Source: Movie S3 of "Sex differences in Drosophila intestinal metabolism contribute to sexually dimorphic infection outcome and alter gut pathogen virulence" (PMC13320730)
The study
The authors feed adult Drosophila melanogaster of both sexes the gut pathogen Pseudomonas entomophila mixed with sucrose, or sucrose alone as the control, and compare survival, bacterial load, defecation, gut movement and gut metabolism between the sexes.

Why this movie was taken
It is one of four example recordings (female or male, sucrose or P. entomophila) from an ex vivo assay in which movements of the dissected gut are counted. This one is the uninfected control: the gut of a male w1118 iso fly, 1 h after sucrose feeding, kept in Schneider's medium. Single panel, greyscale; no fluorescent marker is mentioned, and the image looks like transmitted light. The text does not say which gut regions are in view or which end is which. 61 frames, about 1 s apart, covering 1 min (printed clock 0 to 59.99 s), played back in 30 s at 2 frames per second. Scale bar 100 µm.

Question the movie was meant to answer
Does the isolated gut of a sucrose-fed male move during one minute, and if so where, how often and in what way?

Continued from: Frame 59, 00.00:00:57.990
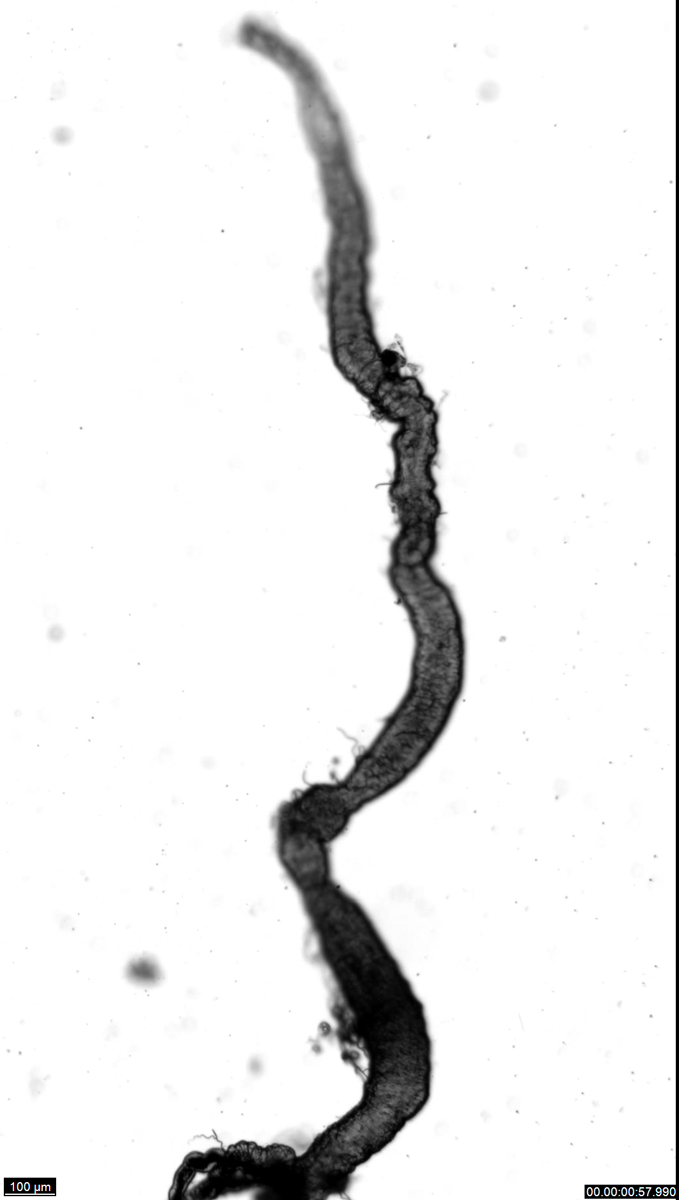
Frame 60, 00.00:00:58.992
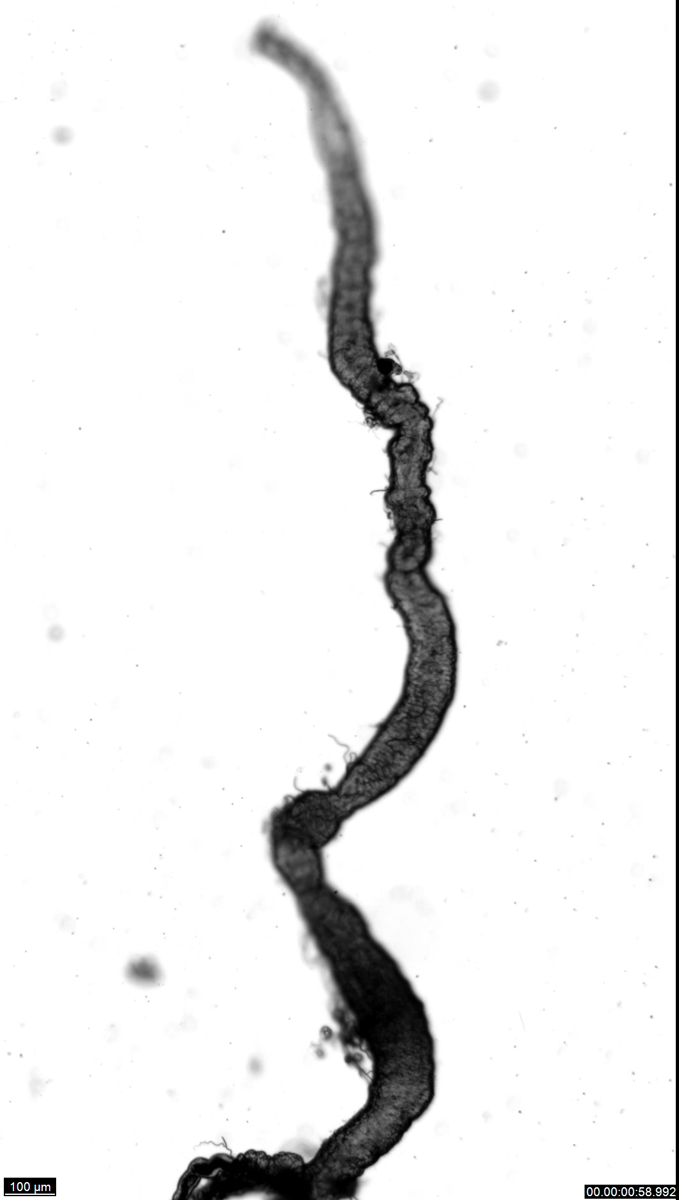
The gut-wide movement continues at roughly half its earlier speed, so the strong pull is tapering rather than snapping back. The clump, scalloped segment and middle tube shift together by about 20 µm, partly along the axis and partly sideways, with scallops and lengths nearly unchanged, as expected of tissue being towed. The swelling and short segment move with them by a similar amount but fold little further.

Farther along, the tapered start of the opaque segment swings with the waist while its broad part and the far-end tissue edge the opposite way, deepening the bend. In the same second its tapered wall pinches clearly, losing about 11 µm of its roughly 120 µm width at the same place as at 19, 25 and 53 s, and again about six seconds after the last pinch. The ring of muscle here therefore keeps its own timing while the whole gut is being displaced, which makes twisting alone an unlikely cause of the pinch. Whether it shares in the gut-wide pull is not shown, since the pull began a second earlier while this wall was smooth.

The bulb moves about 30 µm, sideways and toward the clump, closing that distance by only 2–3% and staying slim; towing plus slight bending suffices. No constriction travels along the gut.

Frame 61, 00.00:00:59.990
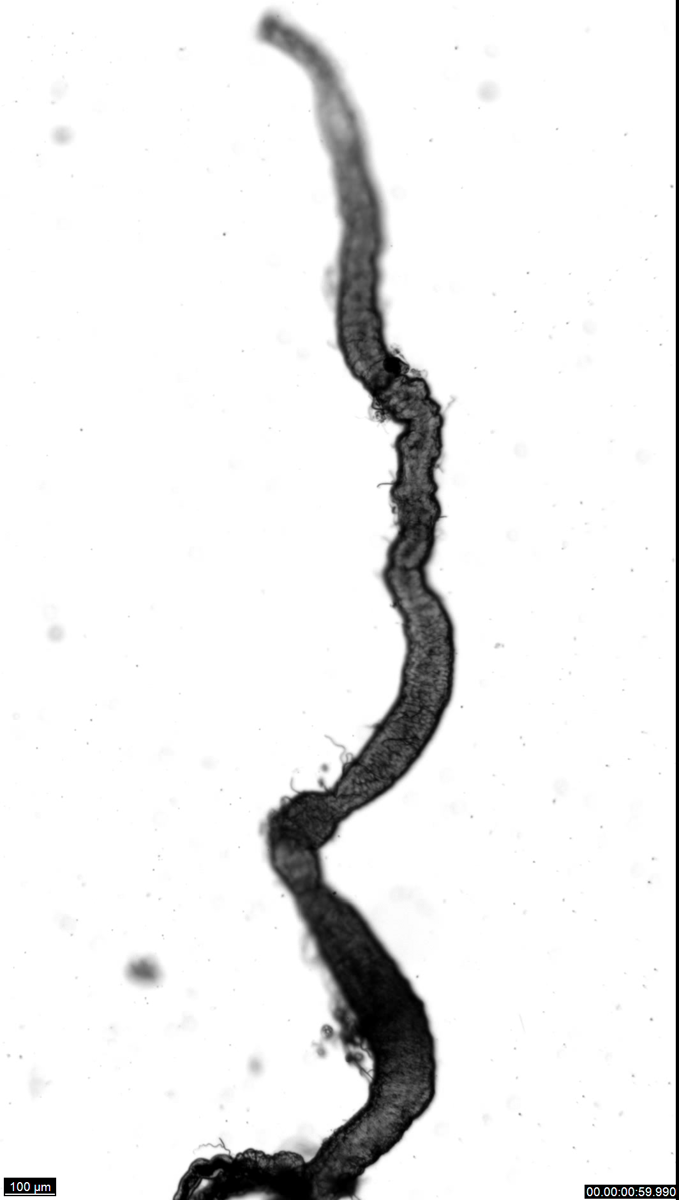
The upper gut starts to relax and lengthen again while the fold beyond the swelling persists, so the gut-wide pull is probably being released unevenly. The bulb and cut end move about 25 µm outward and bulb-to-clump length grows by roughly 3%, though slight rolling at the clump could exaggerate this. The lower scalloped segment slides back outward by about 10 µm as well as sideways, with its scallops intact. The swelling, short segment and broad opaque part barely move, so recoil in the tube above them, or a residual roll, fits better than release at the waist. The opaque segment's pinch has opened within the second, as before.

Over the minute, this isolated, uninfected male gut moves repeatedly and in three main ways: bending and shortening of the narrow limb, with fast releases near 4–5, 20, 32, 44 and 57 s; a brief pinch at one fixed place in the opaque segment, most often about every 6 s; and pulsing of the far-end lobe, fastest in the first 16 s. One late pull displaces the whole gut. No travelling constriction appeared, so propulsion of contents is not demonstrated. Longitudinal muscle best explains the limb and circular muscle the pinch, but both are inferred from shape alone.

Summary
This isolated male gut keeps moving without brain, circulating hormones or bacteria. Known anatomy supplies the likely engine: outer longitudinal fibres that shorten and bend the tube, and inner circular fibres that narrow it. Most displacement is in the narrow limb with the free cut end. It swings from side to side, by about 105–130 µm a second at 4–5 s and 165 µm at 32 s. It also shortens slowly, holds, and lengthens quickly, by 4–10%, near 4–5, 20, 32, 44 and 57 s. The bulb turns short and round during shortening and slim during release, which fits longitudinal muscle tightening and relaxing.

The tapered part of the opaque segment pinches repeatedly at one place, about 140 µm beyond the waist: clearly at 19, 25, 53 and 59 s, more weakly at 5, 13, 28, 36 and 42 s, and barely at 48 s. It loses 3–13 µm of its roughly 120 µm width, closes within a second and opens over one to three. A tracheated lobe at the far end also pulses, fastest in the first 16 s. The scalloped segment and middle tube mostly follow passively. At 58 s the whole gut slides and rolls; by 60 s the upper gut has begun to lengthen while the fold beyond the swelling persists. The waist persists throughout, so it is probably fixed anatomy.

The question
Yes, this sucrose-fed male's gut moves within the minute, and the movie shows that clearly. Where: the narrow limb, one ring of the opaque segment, the far-end lobe, and once the whole gut. How often: five fast limb releases 12–16 s apart with smaller swings between them, about ten pinches 3–8 s apart (most often about 6 s), and one gut-wide pull from 58 s. The counts remain approximate, because they depend on what qualifies as a movement and one-second sampling can miss brief twitches.

"In what way" is partly answered: bending, lengthwise shortening and local narrowing, but no travelling constriction and no visible propulsion of contents. The muscle layer is inferred from shape. One gut cannot establish sex or infection effects.

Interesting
First, the pinch stays in one place and keeps its timing even while the whole gut is displaced. It is probably a local ring of circular muscle with its own rhythm. In another study of adult flies, ingested bacteria thickened longitudinal fibres but never circular ones, which serve normal peristalsis (PMC6138423), so a ring contraction in a sucrose-fed control is plausible. I am fairly sure of the pinch and unsure of the rhythm; faster recording with muscle calcium imaging would test both, and would show whether the ring travels.

Second, the limb, the pinch and the lobe run at different tempos, so one whole-gut count mixes several sources. The limb's free end also lets a small one-sided contraction swing the tip widely and tow its neighbours. The lobe is unidentified; a crop is one guess, since fly crops contract about 9–29 times a minute depending on filling (PMC5363830). Regional markers, and counting each region separately after pinning or cutting, would show how far towing inflates the count.

Third, the pull at 58 s displaces the waist and the far-end tissue at the same moment, and a smaller, reversible version occurs at 39 s. Its source may lie in the opaque segment or in tissue beyond the field. I am moderately sure of the pull but unsure of its source, since the gut also rolled. Muscle-reporter imaging in three dimensions, with the far end in view, could locate it.

